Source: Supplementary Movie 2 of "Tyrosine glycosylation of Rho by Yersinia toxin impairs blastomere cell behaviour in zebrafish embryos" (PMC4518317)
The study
The authors inject zebrafish embryos at the one-cell stage with mRNA for Afp18G, the glycosyltransferase domain of Afp18 from a fish pathogen, and test what it does to cells of the early embryo. Afp18G NxN, a mutant without enzyme activity, is the control.

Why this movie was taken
It compares the cell surface of living blastomeres in the two kinds of embryo. Left column: Afp18G NxN; right column: Afp18G. Upper row: DIC transmitted light; lower row: the corresponding widefield fluorescence of Lifeact-GFP, which labels F-actin (shown in grey, brighter where there is more signal). The related figure gives the stage as 30% epiboly (about 4.7 h after fertilization) and the dose as 0.5 pg mRNA per embryo. Animal view. Images 10 s apart for about 5 min; a clock is printed in the upper panels. Scale bar 10 µm. Asterisks and ticks (<) were added by the authors to point out membrane protrusions.

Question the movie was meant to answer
What membrane protrusions, if any, do blastomeres make, where is F-actin during them, and do the two conditions differ?

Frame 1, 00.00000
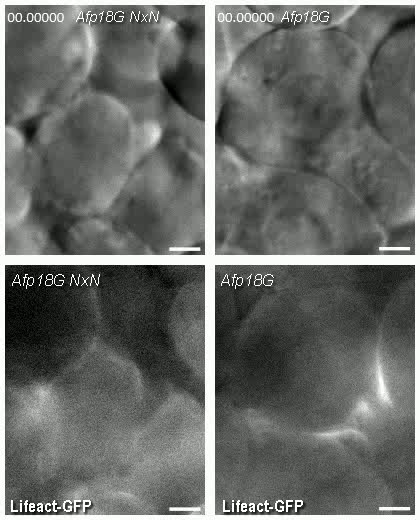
The deep blastomeres of an early zebrafish embryo are being tested for how they control their surface. Under each plasma membrane lies an actomyosin cortex that Rho GTPases keep assembled and tense. In slightly older zebrafish progenitor cells, intracellular pressure drives spherical blebs that at first lack F-actin, whereas lamellipodia and filopodia contain actin throughout their growth (PMC2994655). Blastomeres of this age normally become motile. Afp18 modifies RhoA, B and C (PMC11152714), so Afp18G should shift this balance; the NxN mutant controls for protein without catalysis.

The control blastomeres are compact and rounded to polygonal, with spaces between some of them. A small knob fills the gap beside the central cell. Lifeact-GFP shows a thin cortical line near its base, but the knob itself holds no more than cytoplasm-level signal and no rim. It may be a bleb, but one frame cannot show which cell owns it or whether it is growing. This embryo's strongest F-actin lies on the opposite side, at the contact with another neighbour.

The Afp18G cell is larger, about 45–50 µm against 30–40 µm, and smoothly rounded, perhaps from impaired division (a companion movie shows an Afp18G cell failing cytokinesis), though the focal plane could contribute. F-actin is concentrated in arcs along its borders with neighbours and a patch between them, so the toxin has not abolished filaments. Whether these are stable contacts or active protrusions needs time.

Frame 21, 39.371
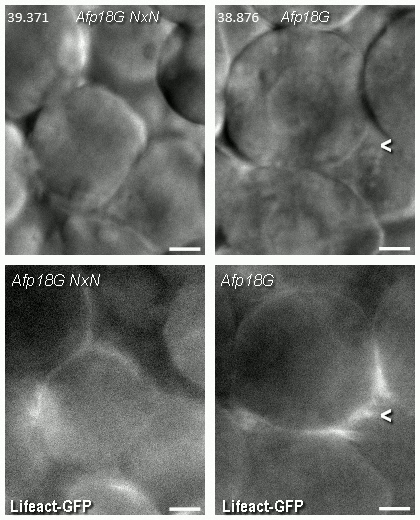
The central control blastomere takes its knob back within about 40 s, which identifies it as the owner and supports a bleb. The tip withdraws by roughly 5 µm while the cell edge at its base bulges out, so the knob shortens to a blunt corner. The Lifeact-GFP line at the base fades there, and no strong signal replaces it in the knob. In other cells, the old cortex under a bleb disassembles and a new contractile one forms beneath the bleb membrane and pulls it in. That probably happens here, but the new cortex is too weak to see in widefield.

In the Afp18G embryo, F-actin is being rearranged at the marked border: the separate patch lengthens into a band that nearly joins the two arcs, and a faint flap edge emerges in DIC. Filaments therefore occupy this protrusion, unlike the bleb, which suggests polymerization-driven, lamellipodium-like activity, perhaps because Rho-dependent contraction is weakened while Rac activity persists. The flap's owner remains unclear.

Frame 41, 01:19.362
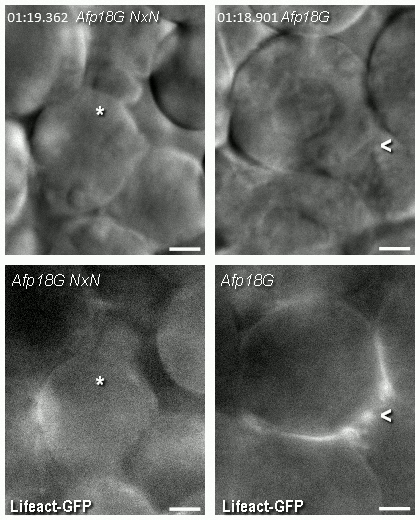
The central control blastomere now makes a new bleb at a different site. Its earlier protrusion has flattened into the cell margin, and after about a minute a rounded lobe appears at the margin facing the upper neighbours, spreading within 10-20 s to about 15 µm wide and 10 µm long. Lifeact-GFP fills the lobe only at about the cytoplasmic level, with no bright leading rim, so cytoplasm probably flows in under pressure where the cortex has failed or released the membrane. The cortical line there fades as the lobe grows, which fits local cortex loss, although the neighbouring contact dims too, so a focus shift may contribute.

The Afp18G cell makes no comparable bleb. Its F-actin stays concentrated along the marked border, where the lower part evens into a continuous arc and short spikes and small patches change shape beside it. This suggests continuing filament turnover in a persistent, actin-rich protrusion, probably driven by Rac or Cdc42, though remodelling of a cell contact remains possible.

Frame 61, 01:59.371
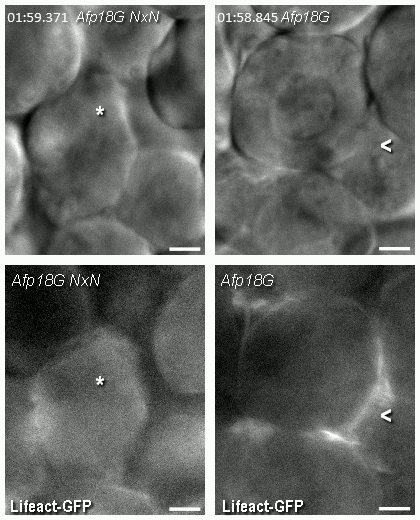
The central control blastomere does not take its second bleb back. It enlarges the neck and merges the lobe into the cell body over about 40 s: the notch beside the lobe smooths out, the lobe becomes a broad, tapered end, and the body narrows by a few micrometres on the same side. Cytoplasm is probably moving into the lobe. Lifeact-GFP shows a brief spot and then only a faint line at the new margin, consistent with cortex rebuilding there but still without a strong actin front. The first bleb shortened, so this cell can either retract or absorb its blebs.

The Afp18G cell still shows no bleb. F-actin at its marked border regroups from a smooth arc with spikes into a straight band that forks where the neighbours meet, and a new ruffled accumulation brightens at the opposite margin. Actin assembly is therefore not confined to one site, although the nucleus sharpening in DIC suggests a focus shift contributes. The forked shape keeps remodelling of cell contacts possible alongside lamellar protrusion.

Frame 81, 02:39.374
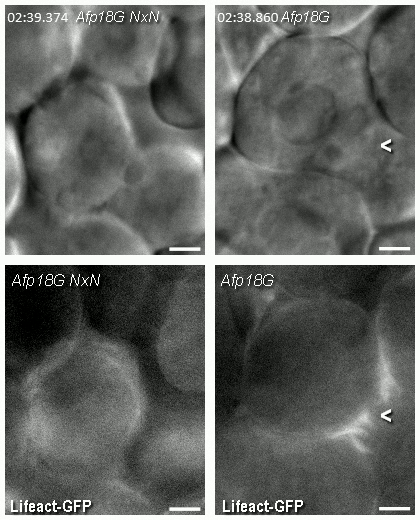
The central control blastomere finishes absorbing its second bleb and rounds up, probably because a contractile cortex has re-formed beneath the former bleb membrane. Over about 40 s its tapered end flattens, gaps open beside the upper neighbours, and Lifeact-GFP sharpens from a faint line into a rim around much of the cell, although a focus shift may contribute. In the last 10 s a round knob about 6 µm wide appears at the border with the lower neighbour, without an F-actin rim. Its abrupt arrival suggests another bleb, perhaps released by renewed cortical tension, but its owner is unclear.

The Afp18G cell stays smooth and bleb-free. F-actin at its marked border splits into an upper arm and a lower patch with several finger-like, apparently free-ended branches, while the accumulations along the opposite and lower margins fade. Free-ended branches favour protrusive, probably lamellipodium- or filopodium-like, assembly over simple contact remodelling, though which cell makes them remains unresolved.

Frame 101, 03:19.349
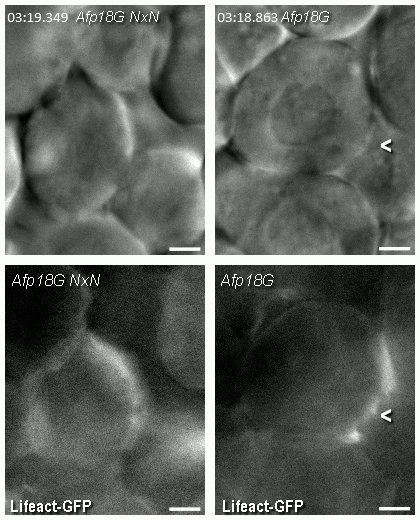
The central control blastomere is strengthening its cortex where the second bleb was absorbed. Over 40 s Lifeact-GFP brightens into a thick band along its smooth margin facing the upper neighbours, without any outward advance. This actin therefore probably belongs to a rebuilt contractile cortex rather than a protrusive front. The cell also draws to a point where it meets those neighbours, perhaps because adhesion holds that corner while the adjoining cortex tightens. The small knob at the lower border is lost as a separate shape within 10 s, as the lower neighbour's rounded edge comes to occupy that place. It may have been that neighbour's bleb, widened and absorbed, but its owner is still unproven.

The Afp18G cell remains bleb-free. The finger-like branches disappear within 10 s, leaving a smooth F-actin arc that then narrows, with a bright spot condensing at its lower end. Such rapid loss fits short-lived protrusions folding back or disassembling, although the nucleus changes in DIC, so a focus shift may contribute.

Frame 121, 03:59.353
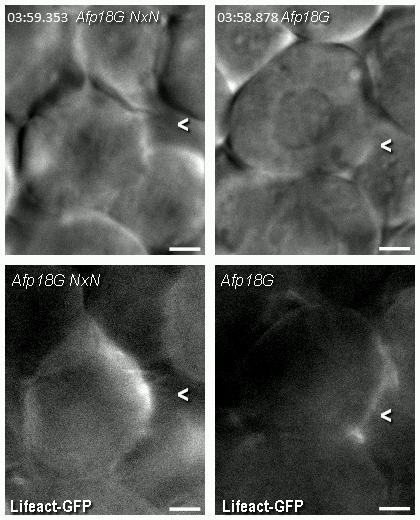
The central control blastomere now pushes out an actin-rich margin, behaviour unlike its blebs. Facing the upper-side gap, the edge advances gradually by about 4 µm over 40 s, roughly 0.1 µm per second, while the opposite edge does not follow it, so the cell is extending rather than shifting. Its rounded outline becomes a corner with a thin tip alongside the upper neighbour. Lifeact-GFP stays concentrated in a crescent that moves out with the edge, and by the end fine strands extend beyond it at the newly marked site. This suggests a lamellar protrusion with filopodium-like extensions, probably driven by Rac- or Cdc42-dependent polymerization, although a focus shift could exaggerate the advance. At least part of the band that looked like rebuilt cortex therefore accompanies protrusion. Over the same minutes the contact on the cell's opposite side, earlier its brightest F-actin site, has faded more than its cytoplasm, so F-actin is becoming polarized toward the new front. Control cells can apparently use both modes.

The Afp18G cell still makes no bleb. Its upper F-actin band splays into a forked strand with outward spurs, while the bright lower spot persists and DIC shows a faint flap at the marked border. Fluorescence falls by about a third or more here, in the cytoplasm and in the neighbour alike, so the dimming points to bleaching or focus rather than filament loss. Filaments are still being remodelled, probably in renewed lamellar protrusion, but the flap's owner remains uncertain.

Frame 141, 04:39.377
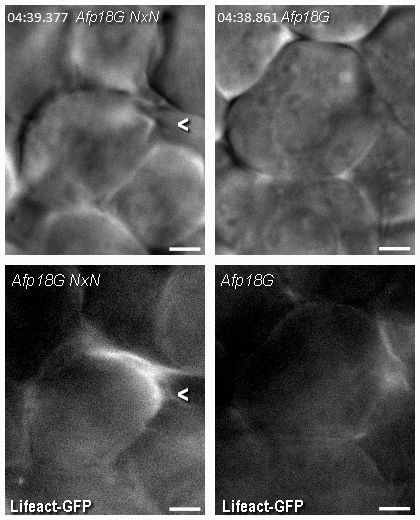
The central control blastomere turns its actin-rich margin into a longer, more polarized protrusion. Over 40 s the F-actin crescent moves out another 3 µm or so, and the fine strands beside the upper neighbour steadily thicken and merge into a tapered extension. It reaches at least 12 µm beyond the rounded margin and runs out of view, while a second, shorter point forms at the tick. DIC shows the same corner sharpening. This sustained, filament-filled growth strengthens the case for polymerization-driven protrusion, probably with actin bundling along the neighbour's surface, although some strands may belong to that neighbour. The cell's opposite upper shoulder becomes rounder in DIC, but Lifeact-GFP still shows a faint tent with thin strands reaching the junction of the upper neighbours. The contact there is probably drawn out rather than released.

The Afp18G cell remains bleb-free, but its outline is no longer simply round. A neighbour presses its upper margin inward by a few micrometres, and a broad lobe becomes distinct at the marked border, its edge moving too slowly for the kind of bleb the control made. The bright lower actin spot fades to a thin line although the rest of the field does not dim, while the upper forked strand broadens into a triangular patch in the gap between cells. Actin-rich protrusion or contact remodelling thus persists at a shifted site, but the blurring nucleus indicates a focus change, and ownership is still unclear.

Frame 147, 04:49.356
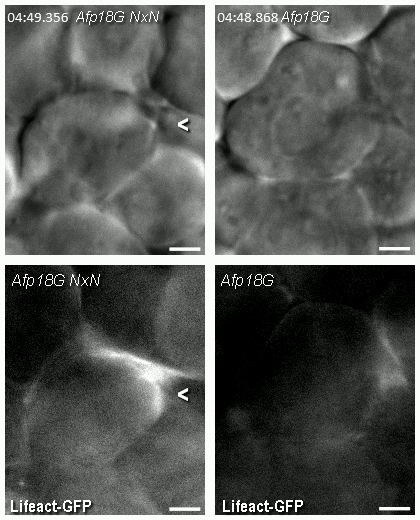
The central control blastomere keeps its actin-rich protrusion and concentrates filaments at its root. Within 10 s Lifeact-GFP brightens where the crescent meets the tapered extension along the upper neighbour, and the narrow space between them partly fills, while the side of the crescent loses signal relative to the cytoplasm. The extension also thickens, but its tip lies out of view, so whether it lengthens cannot be told. The shorter point at the tick becomes blunter. The cell is probably still assembling or bundling filaments at that corner while the side point folds back or merges, though strands from the neighbour may overlap. No new bleb appears.

The Afp18G cell also makes no clear bleb; its margin stays indented by the upper neighbour, with the broad lobe still at the marked border. The F-actin patch in the gap between cells persists as a compact triangle with a sharper lower edge, and the lower spot almost vanishes. The spot dims by about a quarter, no more than the neighbouring cell does, and the nuclear outline sharpens, so this last change is probably optical rather than filament loss. Filaments thus remain at one favoured site. Within these two cells, blebbing distinguishes the conditions; actin-rich structures occur in both.

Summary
Early blastomeres balance a contractile, Rho-controlled actomyosin cortex, which in other cells powers blebs, against actin polymerization, which pushes lamellar protrusions. The central control (NxN) blastomere used both modes. It shortened a knob that had no F-actin rim by 00:39, made a rounded lobe with only cytoplasm-level signal at 01:19, and absorbed it into the cell body by 02:39 as Lifeact-GFP sharpened into a rim. By 03:19 F-actin had thickened at its margin; by 03:59 that margin was advancing at about 0.1 µm per second while F-actin at the opposite contact faded, and by 04:49 it carried a tapered, filament-rich extension along the upper neighbour. The larger Afp18G cell made no clear bleb. F-actin at its borders was remodelled throughout: arcs at 00:00, a more continuous arc with spikes at 01:19, finger-like branches at 02:39, a forked strand at 03:59 and a triangular patch at 04:49. Afp18G therefore leaves filament assembly active. Afp18 modifies RhoA, B and C (PMC11152714), so it probably weakens Rho-dependent contraction while Rac or Cdc42 activity persists, though no GTPase or tension was measured here.

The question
The movie answers partly. The control blastomere blebs, with no F-actin enrichment in the lobe (01:19) and a rim afterwards (02:39), then makes a lamellar protrusion with filopodium-like strands, where F-actin fills the advancing margin (03:59, 04:49). The Afp18G cell shows only actin-rich, apparently lamellar or filopodium-like structures, clearest at 02:39 and 03:59. The visible difference is thus absence of blebbing, not loss of actin-rich protrusion. Limits are one central cell per condition, five minutes, widefield blur, focus changes and unresolved ownership in the Afp18G gap. Fluorescence in the Afp18G panel also falls by more than half, in cytoplasm and neighbours too, so its late dimming does not show filament loss. Frequencies and a general effect of the toxin cannot be judged.

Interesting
The control blastomere changes from blebbing to actin-rich protrusion within about two minutes, after its cortical rim returns. This could mean a shift from Rho toward Rac activity in one cell. Yet zebrafish germ cells favouring actin-rich protrusions over blebs had mildly higher RhoA and unchanged Rac1 (PMC10110502), so a better attached cortex is an alternative. The sequence is fairly clear, the cause speculative. Rho and Rac biosensors with confocal imaging could test it.

The Afp18G cell is about 45–50 µm wide against 30–40 µm, which could reflect failed or delayed cytokinesis, a Rho-dependent process. In the study's companion hour-long movie, an Afp18G cell separates its chromosomes without dividing and several cells hold two nuclei. Failed division is therefore a plausible cause, but this cell's own history is unknown, and focal plane and cell choice matter. A nuclear marker followed in the same cell would settle it.

The Afp18G cell starts nearly round but by 04:49 has an indented outline with a broad lobe at the marked border, where F-actin is dim. It could be a soft cortex moulded by neighbours, a lamella out of focus, or even a slow bleb, though its edge moved only a few micrometres. Confidence is low; mosaic membrane labelling would settle ownership, and micropipette aspiration would measure cortical tension.

